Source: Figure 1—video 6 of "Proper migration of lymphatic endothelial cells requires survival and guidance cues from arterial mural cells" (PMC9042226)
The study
The authors film LECs and mural cells (cells that sit around arterial intersegmental vessels) in live zebrafish embryos, and test by cell ablation and drugs what mural cells and secreted signals do in LEC migration from the horizontal myoseptum, the midline region of the trunk.

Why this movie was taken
It is one of a pair of example recordings, used when LECs were compared by their relation to mural cells. It is a confocal time-lapse in the trunk of an untreated embryo from 2 days post fertilization. The caption does not name the reporters; from the linked figure they are probably lyve1b:DsRed2 (grey; veins and lymphatics) and pdgfrb:GAL4FF;UAS:GFP (green; strong in mural cells, lower in mesenchyme, also in floor plate and hypochord). Arteries have no marker of their own in this combination. Right panel: merge, with clock, apparently h:min:s, 00:00:00 to 20:49:52. Left panel: apparently the lyve1b channel alone, inverted (dark is signal). Scale not given.

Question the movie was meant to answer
How does the LEC move and change shape over time, and where is it relative to green cells?

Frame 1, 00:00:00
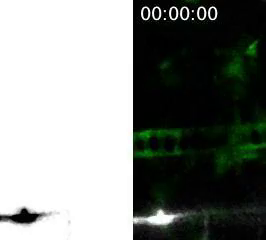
Lymphatic endothelial cells (LECs) in the zebrafish trunk leave the cardinal vein and pause at the horizontal myoseptum as parachordal LECs. In earlier work, they then migrate dorsally or ventrally, mostly along arterial intersegmental vessels, to build the trunk lymphatics. Arterial endothelium supplies guidance such as Cxcl12 and, during these days, recruits pdgfrb-positive mural cells. The experiment asks whether those mural cells also guide LECs, so the cell's path must be compared with theirs. Arteries are unmarked here, so any route has to be inferred.

At the start, one LEC, strongly positive for the presumed lyve1b reporter, lies along what is probably the horizontal myoseptum. Its spindle-shaped body is drawn out along the body axis, with thin processes at both ends, as expected of a cell that has not yet committed to a dorsal or ventral route. A short bump on its dorsal side may be an early protrusion, and faint pdgfrb signal sits just above it, too diffuse to call a mural cell.

Farther dorsally, the pdgfrb-positive band with dark gaps is probably floor plate, not a vessel. The scattered patches above and below it could be mural cells or weaker mesenchyme; shape and persistence should help separate them.

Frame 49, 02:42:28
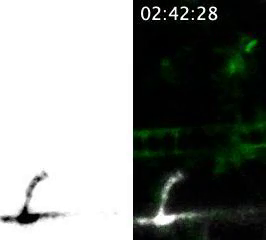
The LEC commits to a dorsal route by building one leading protrusion while its brightest part, possibly but not certainly the cell body, stays at the horizontal myoseptum. The earlier bump was probably its starting point: within the first hour a thin process rises there, then lengthens and thickens as reporter-filled cytoplasm moves in behind the tip. Advance nearly stalls between about 1:40 and 2:05, though the process keeps filling, and it then extends again, its tip curving sideways along the body axis. Probably actin-driven extension explores first, and new adhesions stabilise the process before the body is pulled along. The processes along the myoseptum persist, so the cell has not fully repolarised.

Faint pdgfrb signal flanks the lower protrusion, where the diffuse patch lay at the start. It could be a weakly labelled mural cell or mesenchyme, and it does not show that contact steers the LEC. The brighter patch beneath the presumed floor plate remains separated from the tip. An unmarked artery could also be guiding this path.

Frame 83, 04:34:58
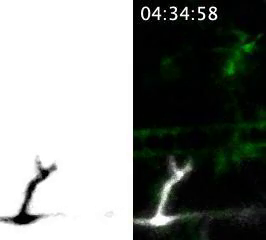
The LEC now pauses to fill its front, then splits it into two exploratory branches. Tip advance is slight until about 3:30, while reporter-filled cytoplasm gathers into a bulb behind the tip. A short process then extends obliquely along the existing heading, and by 4:10 a second sprouts dorsally from the bulb, lengthening by 4:34 into a fork just below the presumed floor plate. Probably separate actin-rich protrusions are sampling competing directions, with neither yet dominant.

The shaft fills markedly only at the end, as the myoseptal spindle dims by about a sixth and one myoseptal process thins to a thread. The paired change suggests that volume is moving from the spindle into the dorsal arm, so the two are probably continuous at this stage, though most of the dense material remains at the myoseptum.

The oblique branch points toward the pdgfrb-positive patch, but a gap remains. That patch connects faintly to the brighter, now elongated, process-bearing cells farther dorsally, so they could be mural cells along an unmarked artery. The other branch has no such obvious target, so contact with these cells did not trigger the fork.

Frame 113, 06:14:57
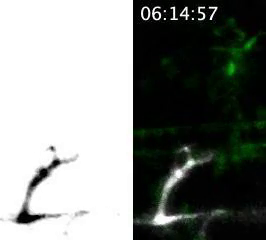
The LEC resolves its fork by withdrawing one branch and reinforcing the other, then starts exploring again from the new front. The dorsal branch frays and shrinks to a stub by about 5:25, while the oblique branch fills into a second bulb. Probably its adhesions held, so cytoplasm could follow. From 5:37 a thread grows dorsally and briefly outlines a loop with the front. By 6:14 its small branched tip overlaps the lower edge of the presumed floor plate, and its clearest link is to the front bulb.

A second process extends from that bulb toward the pdgfrb-positive patch, its tip now close to the patch's edge. Contact is unproven in projection, and the heading preceded this approach, so an unmarked artery remains possible.

The shaft's base thins, then partly refills, as material collects farther up the arm. A bright spindle stays at the myoseptum, where one process strengthens as the opposite one fades, so the earlier thinning was not steady withdrawal from the myoseptum.

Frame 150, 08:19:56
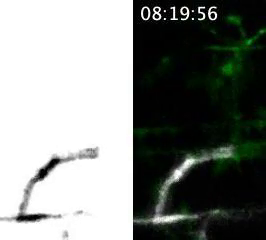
The LEC gives up its dorsal probe and commits to the branch leading to the pdgfrb-positive patch. The branch gains little until about 7:05, then lengthens quickly by 7:30. After that its tip hardly advances but widens into a blunt end, while the dorsal thread shrinks and is gone by 7:54. Probably new adhesions hold the tip there, and protrusive activity concentrates in this branch.

The tip now meets the patch where a faint pdgfrb-positive strand, clearer than before, runs dorsally across the presumed floor plate to the brighter cells. That alignment strengthens the case for mural cells along an unmarked artery. Contact is still unproven in projection, and the artery itself could be what stops the tip.

The peaked junction at the myoseptum flattens into a dimmer spindle, leaving a paler arm base below the dense mid-arm segment. The main cell body may therefore be in the arm, with the spindle its rear or a second LEC.

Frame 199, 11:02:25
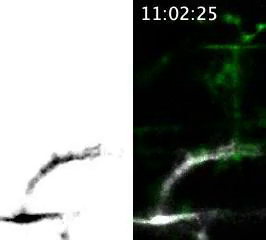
The LEC drains its link to the myoseptum while its front stays anchored beside the pdgfrb-positive patch. From about 8:57 the base of the arm thins, becoming a faint thread by 9:34. By 10:37 a gap appears in the lyve1b channel, although the merge still shows a dim bridge, so separation is not proven. Probably rear adhesions weaken and contractility draws cytoplasm forward: the dense mid-arm segment spreads toward the front, and the front branch fills late in this interval.

The myoseptal spindle, which had dimmed as the arm filled, regains about a third of its signal between 8:20 and 9:35 and then bulges. The arm loses little over that first hour, so simple backflow does not explain the recovery. A separate LEC that extends along the myoseptum is likelier, though a reshaping rear of one cell is possible.

The front barely advances. A small dorsal loop re-forms at the bend at about 9:10 to 9:22 and is soon withdrawn, so dorsal probing there had not ended. The blunt front splits into two prongs, with faint signal reaching over the patch from about 10:24. By 11:02 the upper prong lies at the foot of the pdgfrb-positive strand, now sharper. The LEC may be probing for a dorsal turn there, but an unmarked artery along that strand could provide the cue.

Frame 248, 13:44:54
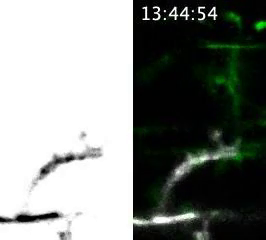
The LEC tests the route past the pdgfrb-positive strand, abandons it, and starts a new dorsal sprout near the strand's foot. Its lower prong reaches over the patch by about 11:52 and is most continuous at 12:17, but is back at the strand by 12:42. A faint dorsal process, just visible at 12:17, swells into a rounded tip on a thin stalk by 13:19, then shrinks somewhat by 13:44. Probably protrusions beyond the strand fail to stabilise while a dorsal cue favours this one. The sprout rises slightly to one side of the strand, so nearness does not show direct contact guidance.

The strand brightens, and diffuse signal beside it condenses into a body with a process joining it, as expected of a mural cell settling on an unmarked artery. Faint pdgfrb signal also spreads to the sprout's side of this cell, dorsal to the sprout's tip.

The rear tether refills by 12:17, then thins again, so release is not steady; the dim bridge persists, and the dense mid-arm segment has hardly moved.

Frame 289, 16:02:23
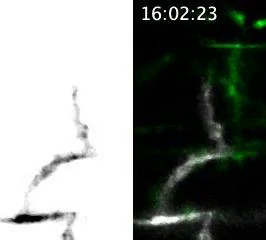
The LEC turns dorsally for good over this interval, giving up its prongs at the foot of the pdgfrb-positive strand and investing in the sprout beside it. Until about 14:22 the two compete: a prong lengthens along the strand's foot while the sprout is a faint thread. By 15:12 the prongs have shrunk to a point and the sprout has thickened. It then extends quickly, well past the presumed floor plate by 16:02, with reporter-filled cytoplasm pooling behind its slender tip. Probably stable adhesions let the protrusion outgrow its rivals.

The sprout runs roughly parallel to the bright strand and clearly apart from it. Its tip, however, grows toward faint, diffuse pdgfrb signal on the near side of the mural-like cell, present there before the sprout arrived, and meets its lower edge between 15:50 and 16:02. Contact with a thin mural-cell process is therefore possible, though unproven in projection; a diffusible cue or an unmarked vessel could equally set this heading.

The dense mid-arm hardly moves and the rear tether flickers without breaking, so the LEC is mainly elongating. At the myoseptum, a process from the spindle reaches the lyve1b-positive structure beyond its end, joining it at least in projection by about 16:02.

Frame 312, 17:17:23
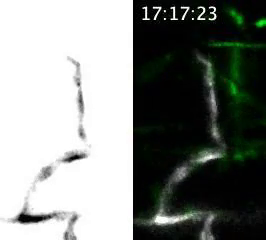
The LEC drives its dorsal sprout through the faint pdgfrb signal beside the mural-like cell, then consolidates it as the front slows. A thin leading filament advances until about 16:39, close to the level of the sharp dorsal pdgfrb-positive line. After that it gains little, while the bulb at the sprout's base disperses and the shaft becomes more evenly filled. By 17:17 the tip kinks away from the strand. Probably cytoplasm catches up with an actin-rich front that is now testing a new heading.

The last prong at the strand's foot is gone by about 16:14, leaving a sharp elbow. The sprout passes the bright body of the mural-like cell at a visible distance. From about 16:15, though, a dim pdgfrb-positive bridge spans that gap and overlaps the upper shaft, while none crosses lower down. The LEC therefore probably meets a side process of this cell, unless the two lie at different depths; an unmarked artery could still guide the route.

Dense material stays near the elbow and in mid-arm. The tether persists, and the myoseptal spindle gathers into a peak at its base, suggesting a mechanical link, within one LEC or between two. The spindle's process remains joined to the neighbouring lyve1b-positive structure until about 17:05, then begins to fade.

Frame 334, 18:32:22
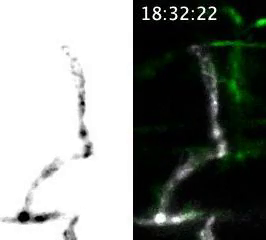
The LEC finally brings bulk material around the elbow and into its dorsal sprout. The dense segment behind the elbow begins to fill the corner by 17:54. Between 18:19 and 18:32 it shifts quickly into the sprout's base, leaving only a dim bridge behind. Probably contractility pulled the cell body, perhaps its nucleus, past the bend once the front was anchored. The LEC is therefore no longer mainly elongating, although a paler mid-arm segment stays behind.

The front gains ground slowly and unevenly, reaching the level of the sharp dorsal line. From about 17:42 its distal shaft broadens and splits into pale-centred strands, where the faint pdgfrb signal overlaps it. This could be a flattened or branching front, or one parting around a mural-cell process; a lumen is not shown. The dim bridge to the mural-like cell persists and looks thinnest and sharpest at 18:32, so a side process may stay in contact while the front consolidates.

At the myoseptum, the spindle contracts into a bright sphere by 17:54, with a second dense lump beside it, and its process loses continuity with the neighbouring lyve1b-positive structure. Mitotic rounding of a separate LEC is possible, as is rear retraction; no division is seen.

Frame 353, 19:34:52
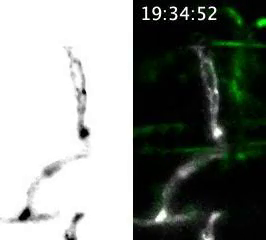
The LEC finishes hauling its dense material past the elbow, then holds it at the base of the dorsal sprout while the front stays put. The last elbow material joins that mass by 18:57, and the bend drains to a faint thread that does not break. Probably contractility gathers the cytoplasm, possibly with a nucleus, behind anchored adhesions. The oval mid-arm segment stays where it was and is now smoother, so it could be a second cell body following the first, or one LEC's nucleus.

The distal sprout's pale-centred strands sharpen into a long loop, as in a flattened or split front; a lumen remains unproven. At 19:22 the tip spreads to both sides at the level of the dorsal pdgfrb-positive line, one arm overlapping the line's near end, perhaps exploring along a barrier or new substrate. A dim pdgfrb-positive bridge still reaches the loop from the mural-like cell, so contact, if it is real, has lasted more than three hours.

At the myoseptum, the sphere becomes a peak pointing into the tether. That weakens my mitotic-rounding suggestion and favours tension along the tether. The neighbouring spindle dims only at 19:34, when the presumed floor plate reappears, so this is a shift of depth, not loss of material.

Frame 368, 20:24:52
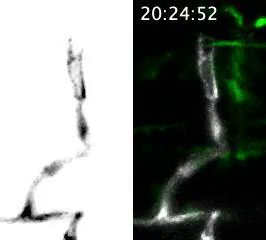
The LEC restarts its dorsal advance. The sideways-spread tip narrows into a single filament by about 19:59, and by 20:24 the front carries two prongs, the longer reaching past the level of the dorsal pdgfrb-positive line. That line is therefore not an absolute barrier, as I had allowed. Behind the tip, the pale-centred front widens and gains a sharp lower end, with a narrow neck below it. It could be a flattened cell, a front split around an unmarked vessel or mural-cell process, or a leading cell joined to a follower; a lumen remains unproven.

The dense mass at the sprout's base stretches from round to spindle-shaped, probably as tension from the front draws it dorsally, though it shifts little. The bright body of the mural-like cell stays apart, but faint pdgfrb signal still bridges to the pale-centred front below the tip. The new advance carries the tip beyond that link, so it does not need the tip itself to touch this cell, while an adhesion farther back remains possible.

At the myoseptum, the spindle is back to the strength it had before the brief depth shift. The end of the neighbouring lyve1b-positive structure is brighter and lies close to the spindle's process, while the peak lengthens into the tether. That myoseptal cell, probably a second LEC, seems to be under tension along the tether.

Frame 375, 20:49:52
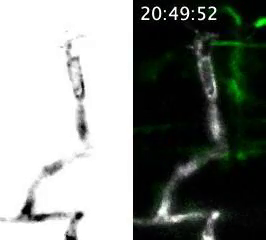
The LEC stops advancing as a simple filament and branches again at its tip, closing off the front behind it. The longer prong thickens and becomes beaded by 20:37. By 20:49 it bears fine processes to both sides, plus a faint dorsal one. The longest crosses just above the dorsal pdgfrb-positive line, toward the mural-cell side. Probably these actin-rich filopodia are sampling a new region.

The shorter prong is gone by 20:49, and the pale-centred front now has a closed upper edge. That weakens the open split-front reading; a flattened cell, an internal vacuole or a lumen remain possible. The dense mass behind the neck barely moves but spreads slightly dorsally. The tether and myoseptal peak persist, so no clean detachment is shown.

Over the whole recording, the LEC met pdgfrb-positive signal near its elbow, then climbed parallel to a mural-like cell. A gap separates it from the bright cell body and strand, but from about 16:00 its tip and then its upper shaft overlap fainter pdgfrb signal linked to that cell. The lower part of the climb shows no such overlap. One recording cannot say whether contact was needed, and secreted cues or an unmarked artery could have guided it throughout.

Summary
Lymphatic endothelial cells (LECs) leave the horizontal myoseptum by extending exploratory protrusions, stabilising some and moving cytoplasm in behind; actin and adhesion are inferred here, not imaged. The LEC sends a process dorsally within the first hour, bends along the body axis, forks by 4:34 and drops its dorsal probes by 7:54, apart from a brief loop near 9:10 to 9:22. By 8:20 its front meets a pdgfrb-positive patch, then stalls for hours while a faint strand above it sharpens, probably mural cells on an unmarked artery. A probe past the strand fails by 12:42. A sprout visible from 12:17 outcompetes its rivals after 14:22, extends fast to about 16:39, entering faint pdgfrb signal beside a mural-like cell near 16:00, and reaches the level of a dorsal pdgfrb-positive line by 18:32. Dense material rounds the elbow between 17:54 and 18:57, probably pulled by contractility. The tip passes that line by 20:24 and branches by 20:49. A thin tether to the myoseptum persists, so this is extension and bulk transport, possibly by more than one LEC.

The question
The movie answers this partly. The shape changes are clear: a spindle (0:00), a branched oblique arm (6:14), a stalled front with a new sprout (13:44), a long dorsal sprout (18:32) and a branching tip (20:49). The front overlaps pdgfrb-positive signal by 8:20 and makes its lasting dorsal turn there. It then climbs parallel to a mural-like cell, separated by a gap from that cell's bright body and strand. The lower climb shows no overlap, but from about 16:00 to the end the tip, then the upper shaft, overlap a fainter pdgfrb-positive extension that bridges the gap. The cell did not track along the bright strand, yet contact with a fine process is neither proven nor excluded in projection, and its necessity cannot be judged from one recording. Secreted cues, an unmarked artery and cell number remain unresolved.

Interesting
1. The advancing front becomes a pale-centred compartment (from about 17:42, with closed ends by 20:49) where faint pdgfrb signal overlaps it. This could be a front parting around a mural-cell process, a flattened cell, a large vacuole or early lumen formation; confidence is low. Membrane and nuclear reporters at higher resolution, viewed in depth, with later dye filling, would distinguish them.

2. A process from the myoseptal cell meets a lyve1b-positive structure ventral to the myoseptum at about 15:40 to 17:05, loses continuity by 17:54, and meets it again, or nearly so, by 20:49. This may be repeated testing of a connection between lymphatic sprouts. The approach and loss are fairly certain in projection, fusion is not. Longer imaging with a junction reporter, or photoconverting one partner, would test it.

3. The lasting dorsal turn comes as the nearby strand sharpens and a mural-like body appears (11:02 to 13:44), and the sprout later reaches that cell's faint side signal, which was already in place. Maturing mural cells might release a short-range cue, or both cells might respond to the artery. The timing is moderately certain, causation is weak. An arterial reporter, with ablation of that mural cell before versus after the turn, would separate these.

